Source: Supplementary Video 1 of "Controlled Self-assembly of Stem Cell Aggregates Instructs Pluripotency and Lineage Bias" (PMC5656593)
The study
The authors culture human pluripotent stem cells (H1 embryonic stem cell line) on patterned self-assembled monolayers on gold. Cell-adhesive spots present a cyclic RGD peptide; the surrounding area is a bioinert background. They vary how the peptide is bonded to the surface and its density, and follow the cells.

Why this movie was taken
It is part of the basic description of cells on spots where the peptide is held by a thioester bond (cycRGDfC); the comparison surface uses an amide bond. The text points to 5% cycRGDfC, but the caption gives no condition. Single cells were seeded densely to cover the spot; spots are usually 1.2 mm circles. Phase contrast timelapse, 10X, 37 °C, no fluorescent marker. One spot is shown; straight lines and brightness steps are probably image tile borders. The printed clock runs from about 15 h 41 min to 60 h 46 min; its zero point is not stated. Scale bar 250 µm.

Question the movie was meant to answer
What happens to the cell population on this surface over time, in its shape, extent and attachment?

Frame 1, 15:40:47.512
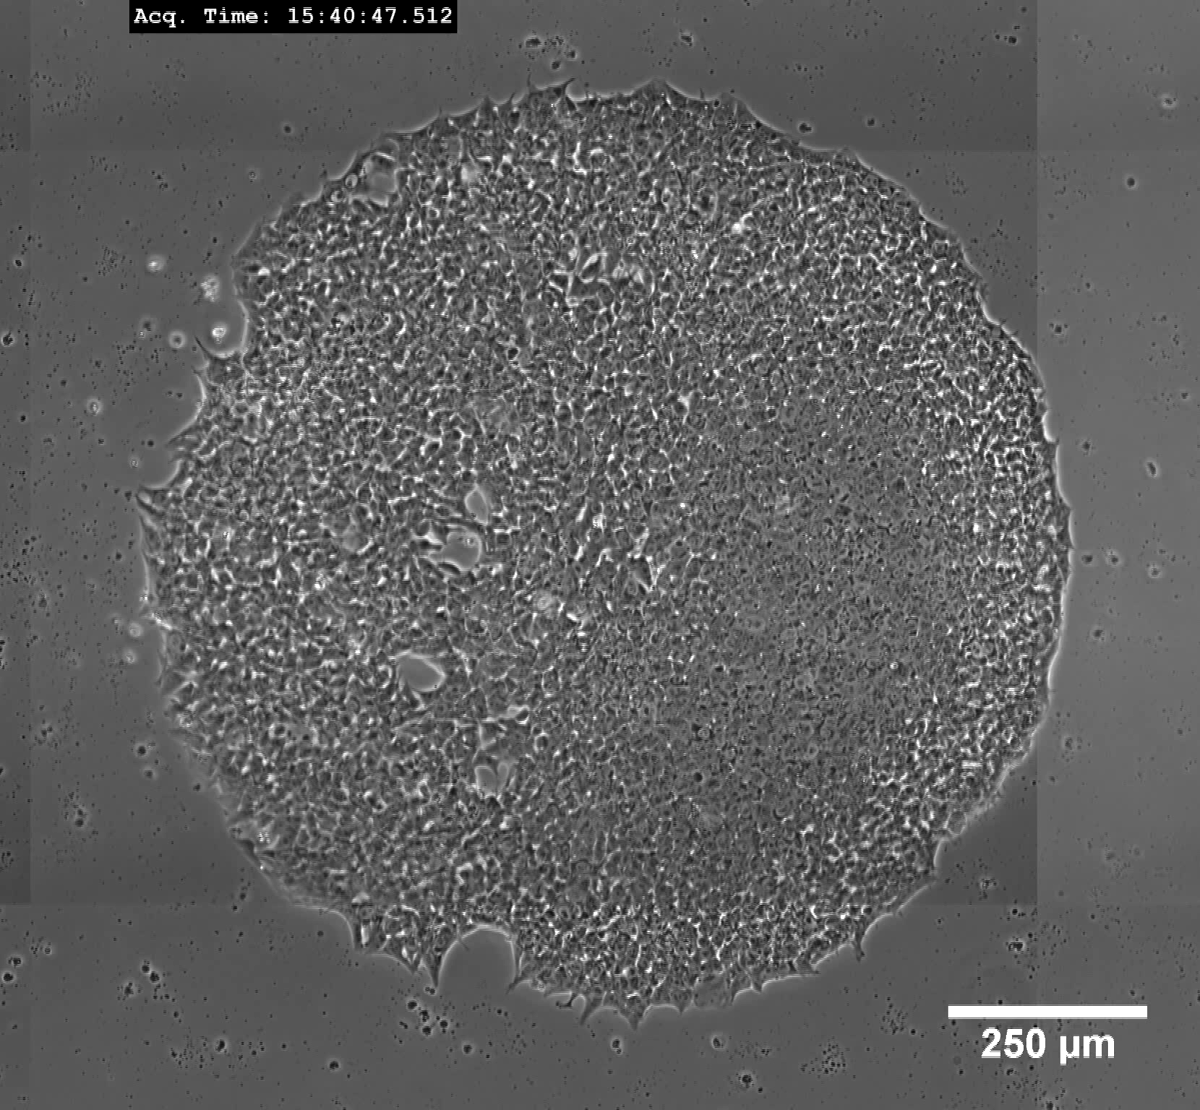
Human embryonic stem cells live as a cohesive epithelial sheet, and here that sheet is held to the surface mainly, at least at first, by integrins, probably αv types, gripping cyclic RGD peptides that are themselves tethered to gold through a thioester-linked monolayer; matrix the cells lay down themselves could add to this. In other hESC colonies, actomyosin is enriched at the edge and most traction is concentrated there, pointing inward (PMC4585749), so the colony pulls on its own rim and its anchors must resist. A thioester is potentially weaker than an amide, because it can be exchanged by free thiols (PMC9441695), so the experiment asks whether this balance of adhesion and tension lasts as the cells multiply.

At this point adhesion is holding. The cells have formed a nearly confluent layer about 1.2 mm across, filling the peptide spot and stopping at the bioinert background, where only debris and a few loose, rounded cells or fragments lie. The margin is scalloped, with pointed cells anchored at the tips and concave arcs between them, including one deep bay; this is the shape expected of a contractile edge pinned at discrete adhesions. A few smooth-rimmed gaps remain inside, either never covered or opened by tension; one frame cannot say. One off-centre region looks flatter, with less bright cell borders, perhaps because cells there are more tightly packed, though focus could contribute.

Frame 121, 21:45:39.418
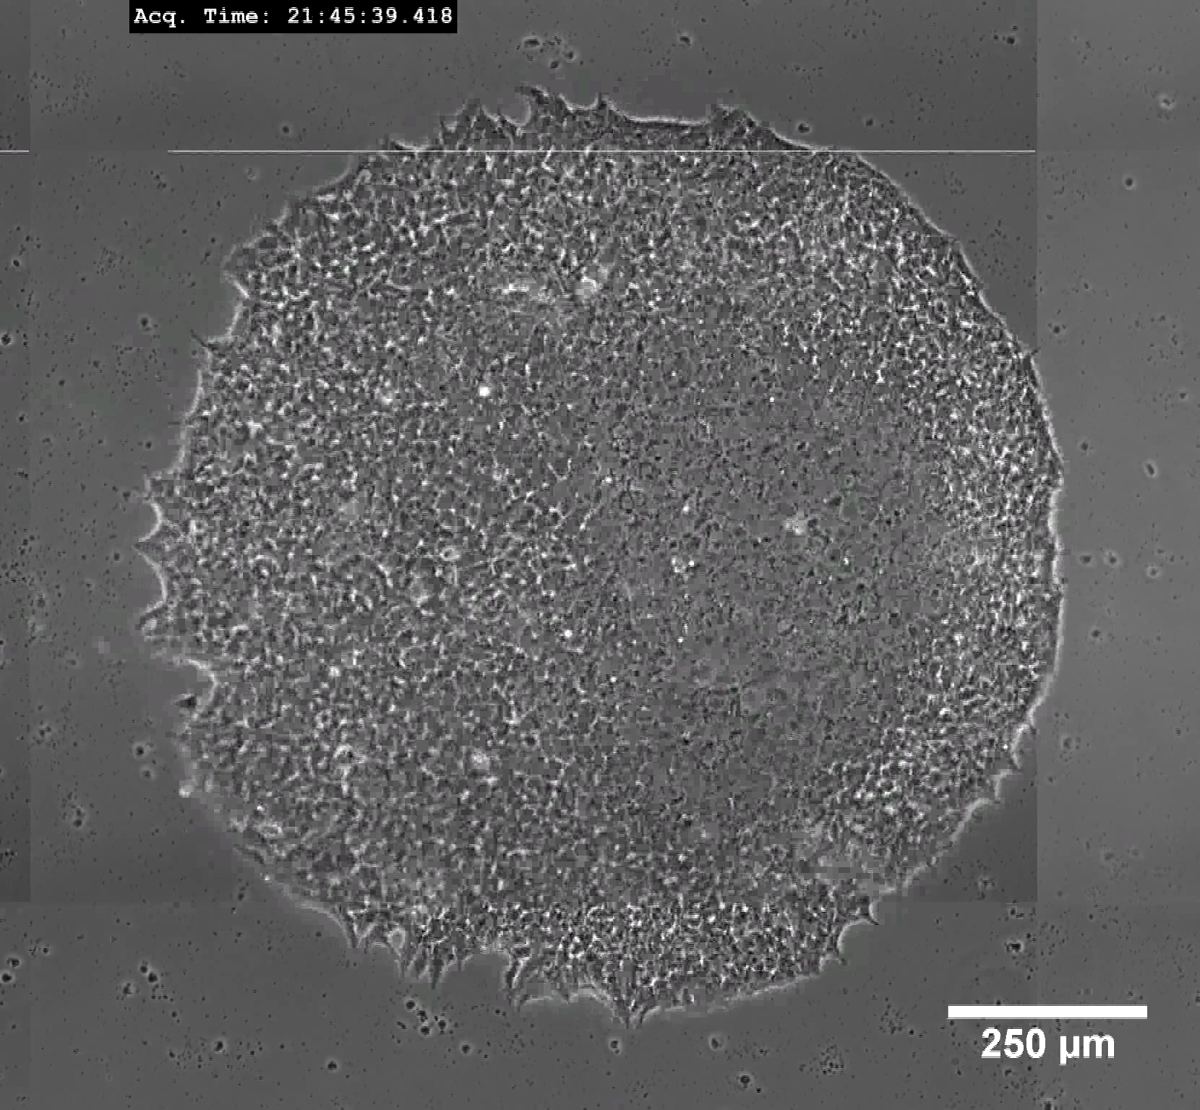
The sheet is sealing itself while its anchors still hold: by 21:45 it covers the spot without a visible internal gap, yet its overall extent is almost unchanged. The gaps were dynamic. Two small ones closed within the first hour, but others widened before they healed, probably under tension in the surrounding cells. One grew to about 85 by 70 µm by 17:15, and two neighbours joined, as the cells between them gave way, into an opening about 115 µm long by 17:45. Both then rounded up and shrank, mostly after 18:45, and were gone by 21:45. Cells probably crawled in over exposed RGD, aided by division and perhaps a contractile actin ring; phase contrast cannot separate these.

At the margin, the deep bay has lost about half its depth, but a new notch has opened on another flank and a stretch of edge has pulled back into a smooth arc between pointed anchors. Cells are thus losing and regaining grip locally, without general detachment. The flatter, fine-grained region has spread toward the centre, consistent with tightening packing as cells multiply.

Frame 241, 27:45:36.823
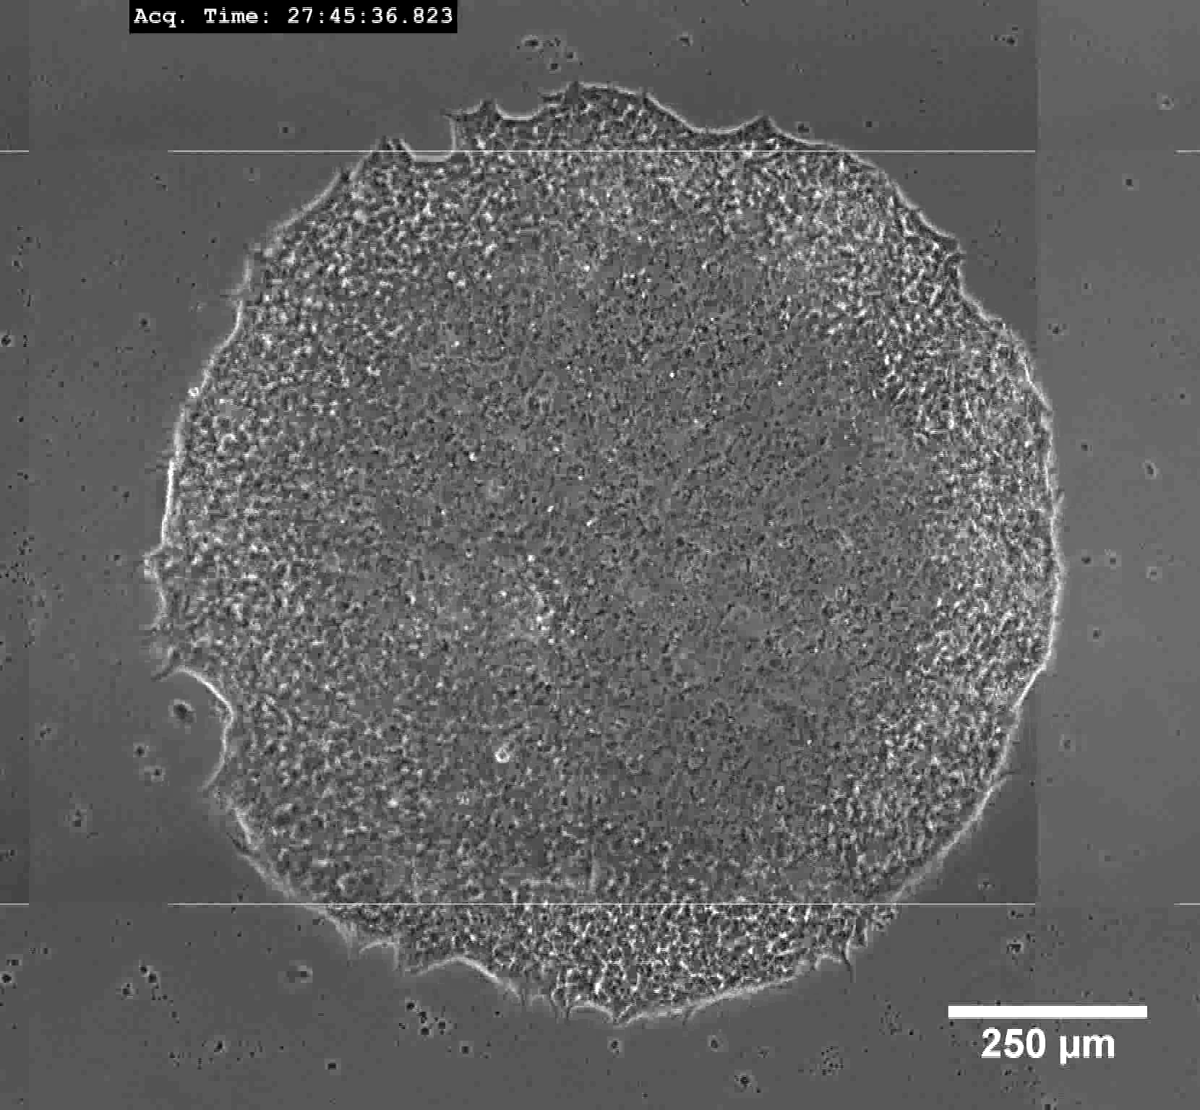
The sheet is still anchored around the full spot, but tension is reorganising its margin: cells give up many small grips and hang from fewer, more widely spaced ones. The left flank went from closely spaced points to one long, taut edge with a bright halo, set back about 30 µm where the points had been. At the upper left, two notches opened by 23:15 between surviving spikes. The lower edge, already a smooth arc along part of its right half, lost much of its remaining fringe in the last hour or so. Such smooth arcs suggest a shared actomyosin cable, as actomyosin bundles spanning several cells run along the edges of other hESC colonies (PMC4585749), though no actin is labelled here, and the halo may also mean a thicker rim.

The notch on the left flank widened mostly in the first hour, then slowed into a bay about 150 µm across. A cell or fragment within it was briefly tethered to the edge, then left isolated, so detachment remains local.

The fine-grained region now fills the centre inside a rim of cells with brighter borders. Its roughly concentric layout makes simple focus tilt less likely; division probably packs central cells into a taller, smoother epithelium, but thickness and density are not measured here.

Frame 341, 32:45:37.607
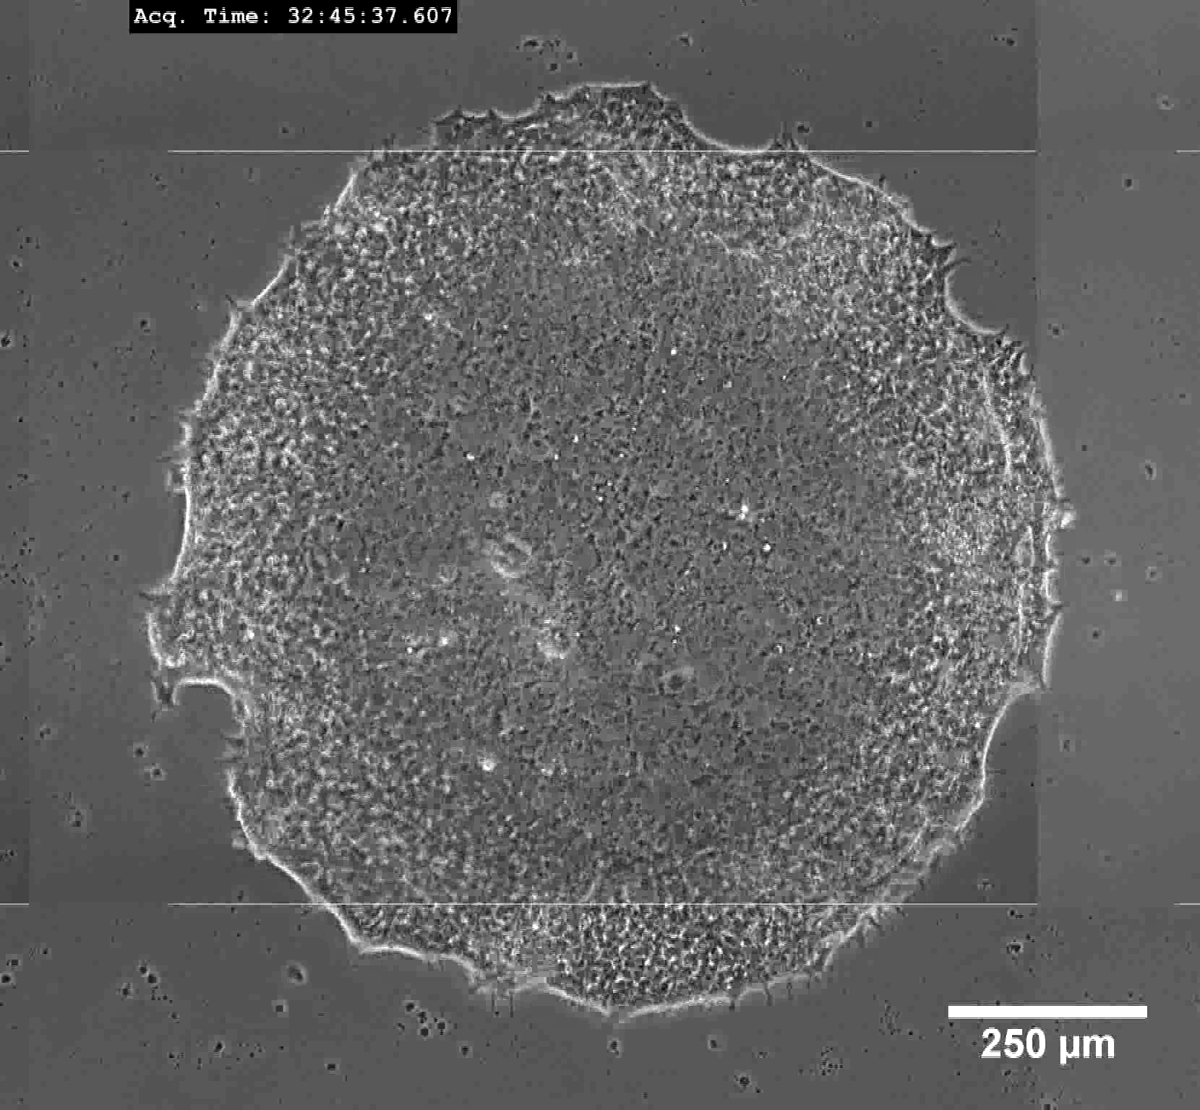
Tension now appears to be outrunning grip at more sites, and the sheet may be starting to separate from its own rim. On the right flank, a bright ridge appeared inside the margin around 29:15 and lengthened. It now runs roughly 40-60 µm inside a spiky outer edge that has barely moved. Probably the thick, cohesive epithelium is pulling inward, leaving a thinner band of anchored cells; a fold or cell piling could look similar.

Elsewhere the edge itself yields. A new bay opened on the lower right flank between 30:45 and 31:45, another on the upper right deepened gradually, and the left flank slipped inward again. Cells still re-spread: the old left bay partly refilled by about 30:15, then opened again, and a top notch closed. So the RGD there probably still supports adhesion.

Near the centre, ridge-like and rounded features became distinct after 30:45. They may mark buckling or piling in a crowded layer, but phase contrast cannot measure height.

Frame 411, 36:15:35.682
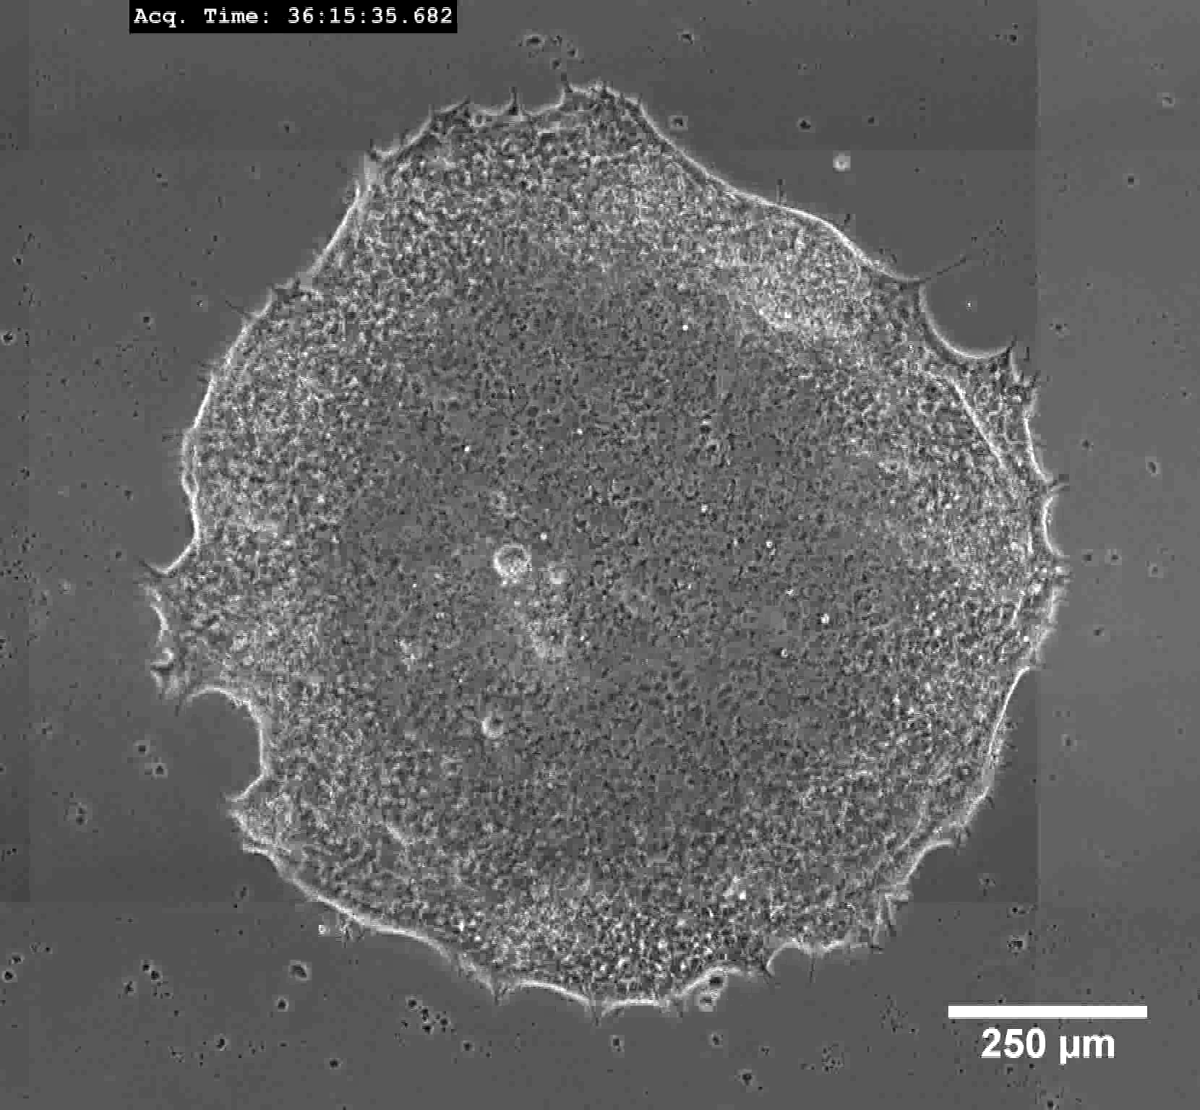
The sheet is now losing whole stretches of its upper right flank, as anchors fail in sequence and the load passes to the survivors. The anchor at the top of that flank let go between 33:45 and 34:15. The scalloped edge then merged into one smooth, haloed margin, set back up to about 80 µm by 36:15. The anchor beside the old bay slid inward too, leaving a long, thin strand probably still stuck to the surface, so cells there are dragged back rather than shed. Cells just inside form a brighter, grainier band, consistent with compaction.

The right-hand ridge shifted inward at its upper end while its spiky outer rim mostly held, supporting a thicker sheet pulling off a thin band; its lower end became indistinct. The left bay deepened, and new notches scalloped the lower right edge, yet most of the perimeter stays anchored.

Near the centre, one earlier "ridge" resolved into a rounded body about 45 µm wide, better explained as a cell cluster or small cyst than as buckling.

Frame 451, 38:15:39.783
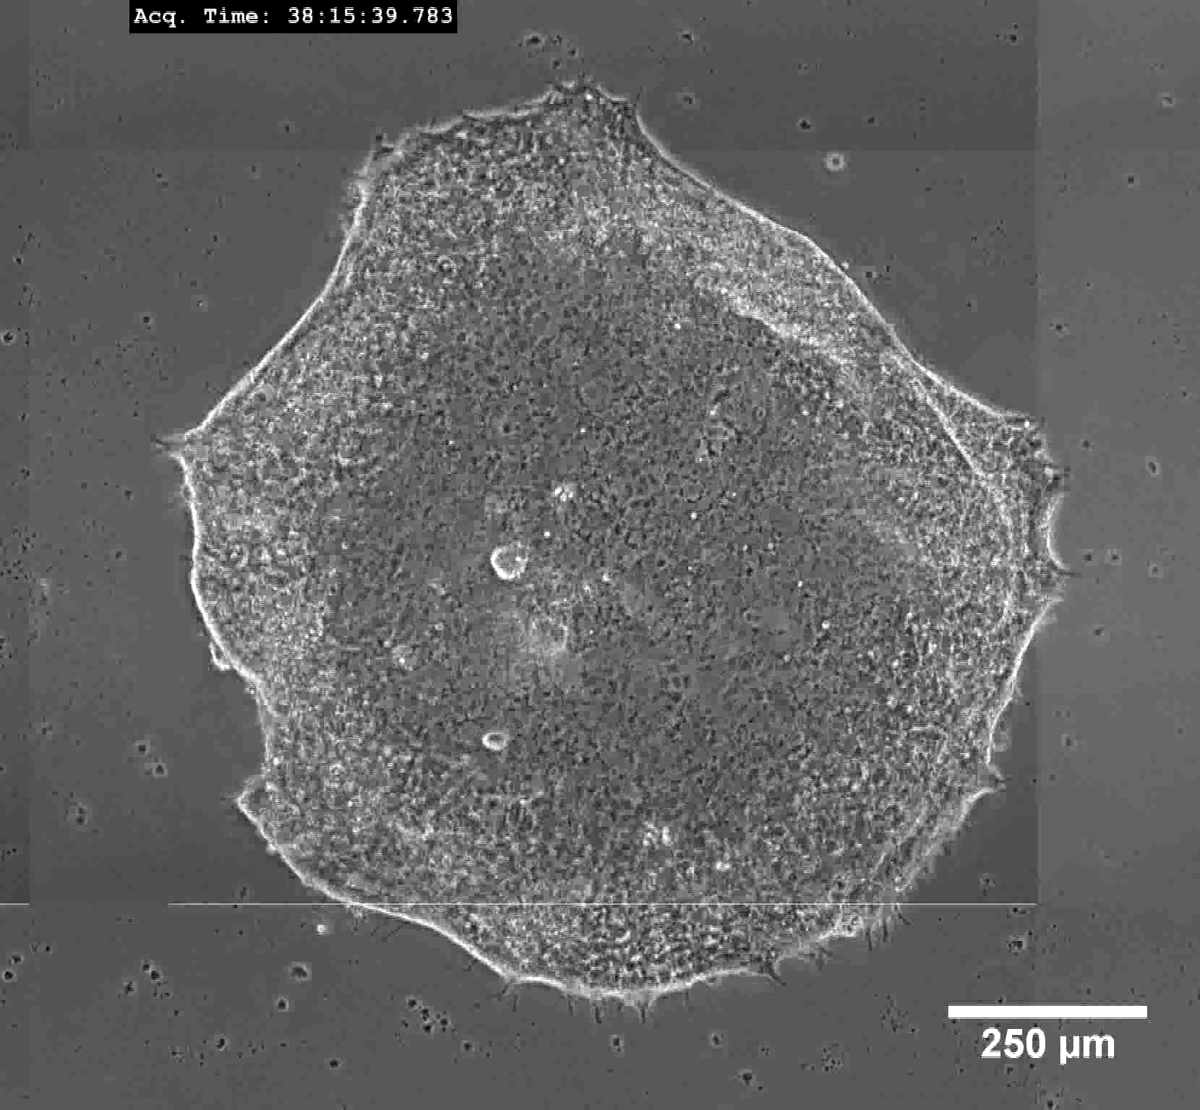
Anchor failure has spread from the upper right to the left side, in abrupt local steps, so the sheet is becoming a polygon strung between a few surviving grips. By 36:45 the anchor beside the right-hand bay had let go and the margin pulled nearly straight. The spiky upper left flank became one long taut edge between 37:15 and 37:45. The lobe above the left bay then slid inward, mostly in the last half hour, by about 50-80 µm. That bay is now shallow because its shoulder withdrew, not because cells refilled it. Retracting cells stay with the sheet, so cell-cell junctions are apparently outlasting the hold on the surface.

The right-hand ridge moved further inward and now runs into the retracted margin, strengthening the idea of a thick sheet peeling off a thin rim. Inside the upper right edge, a sharpened bright line suggests folding or compaction. Notches at the lower right evened out, and its many fine spikes suggest cells there still hold on. Whether the thioester bonds, the monolayer or the integrins gave way cannot be seen.

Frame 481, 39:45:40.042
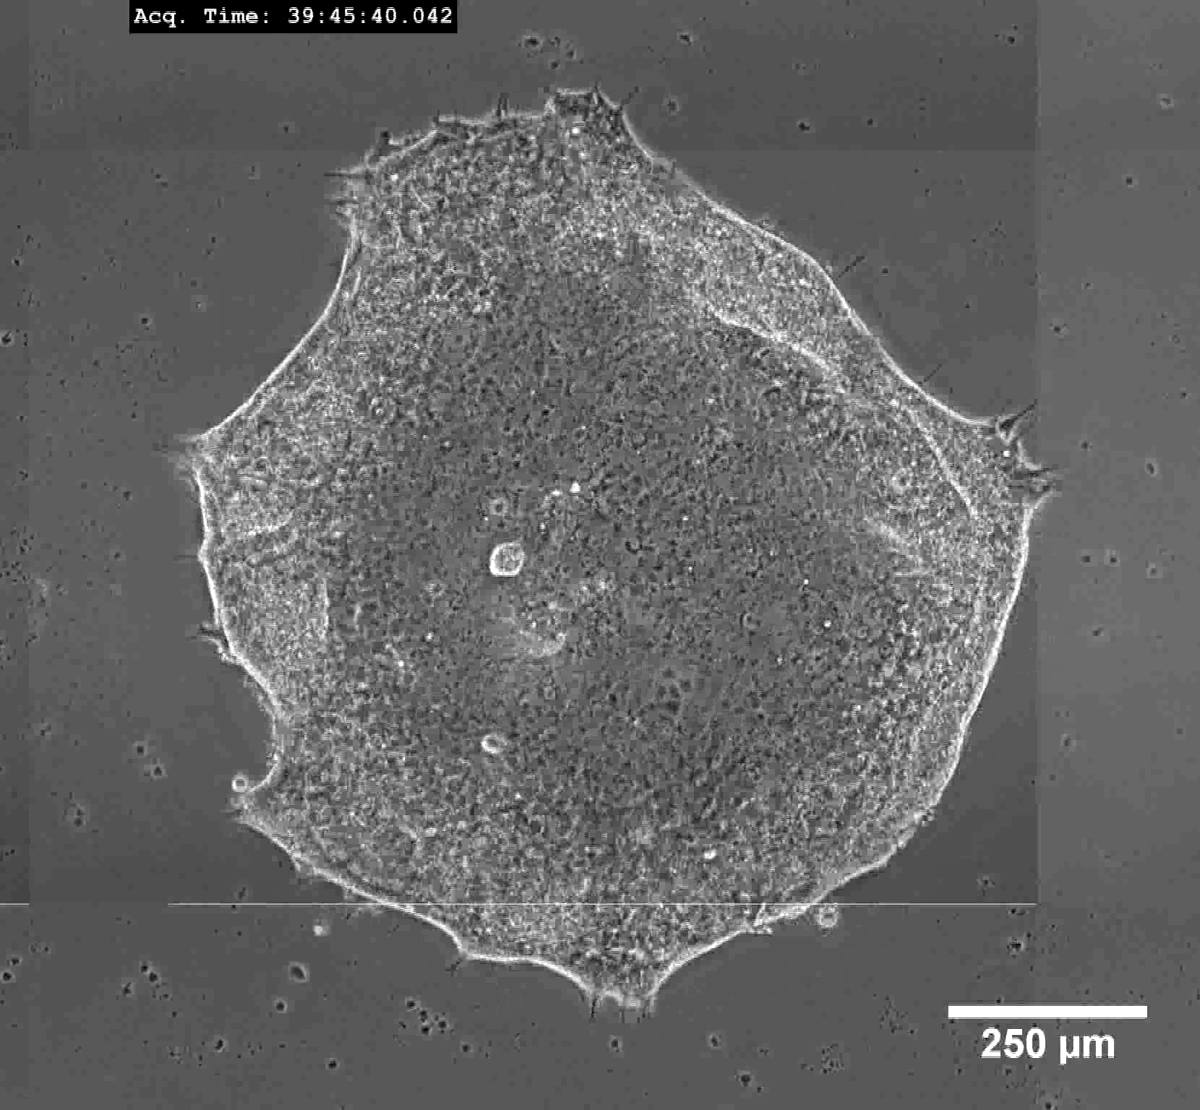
The lower right flank, the last long stretch of well-gripped rim, has now given way, leaving the sheet hanging from even fewer corners. Its spiky edge first yielded near the bottom anchor by 39:15. Within the next half hour the right-hand bay's lower anchor and the spiky flank released, and the margin became one long, smooth arc, set back about 40-80 µm.

The right-hand ridge lost its lower part as this rim came in, remaining only beside the surviving right corner. This fits a thick sheet pulling against an anchored thin band, which then recoiled. The fine spikes I read as lasting hold look more like retraction fibres under load. A rounded cell or cluster was left outside this margin, so release may shed a few cells.

The left flank also slid inward and developed short inner creases, while the upper right line lengthened; both suggest buckling under compaction. The upper left corner, by contrast, regained a slightly advanced, spiky edge, so gripping has not stopped everywhere.

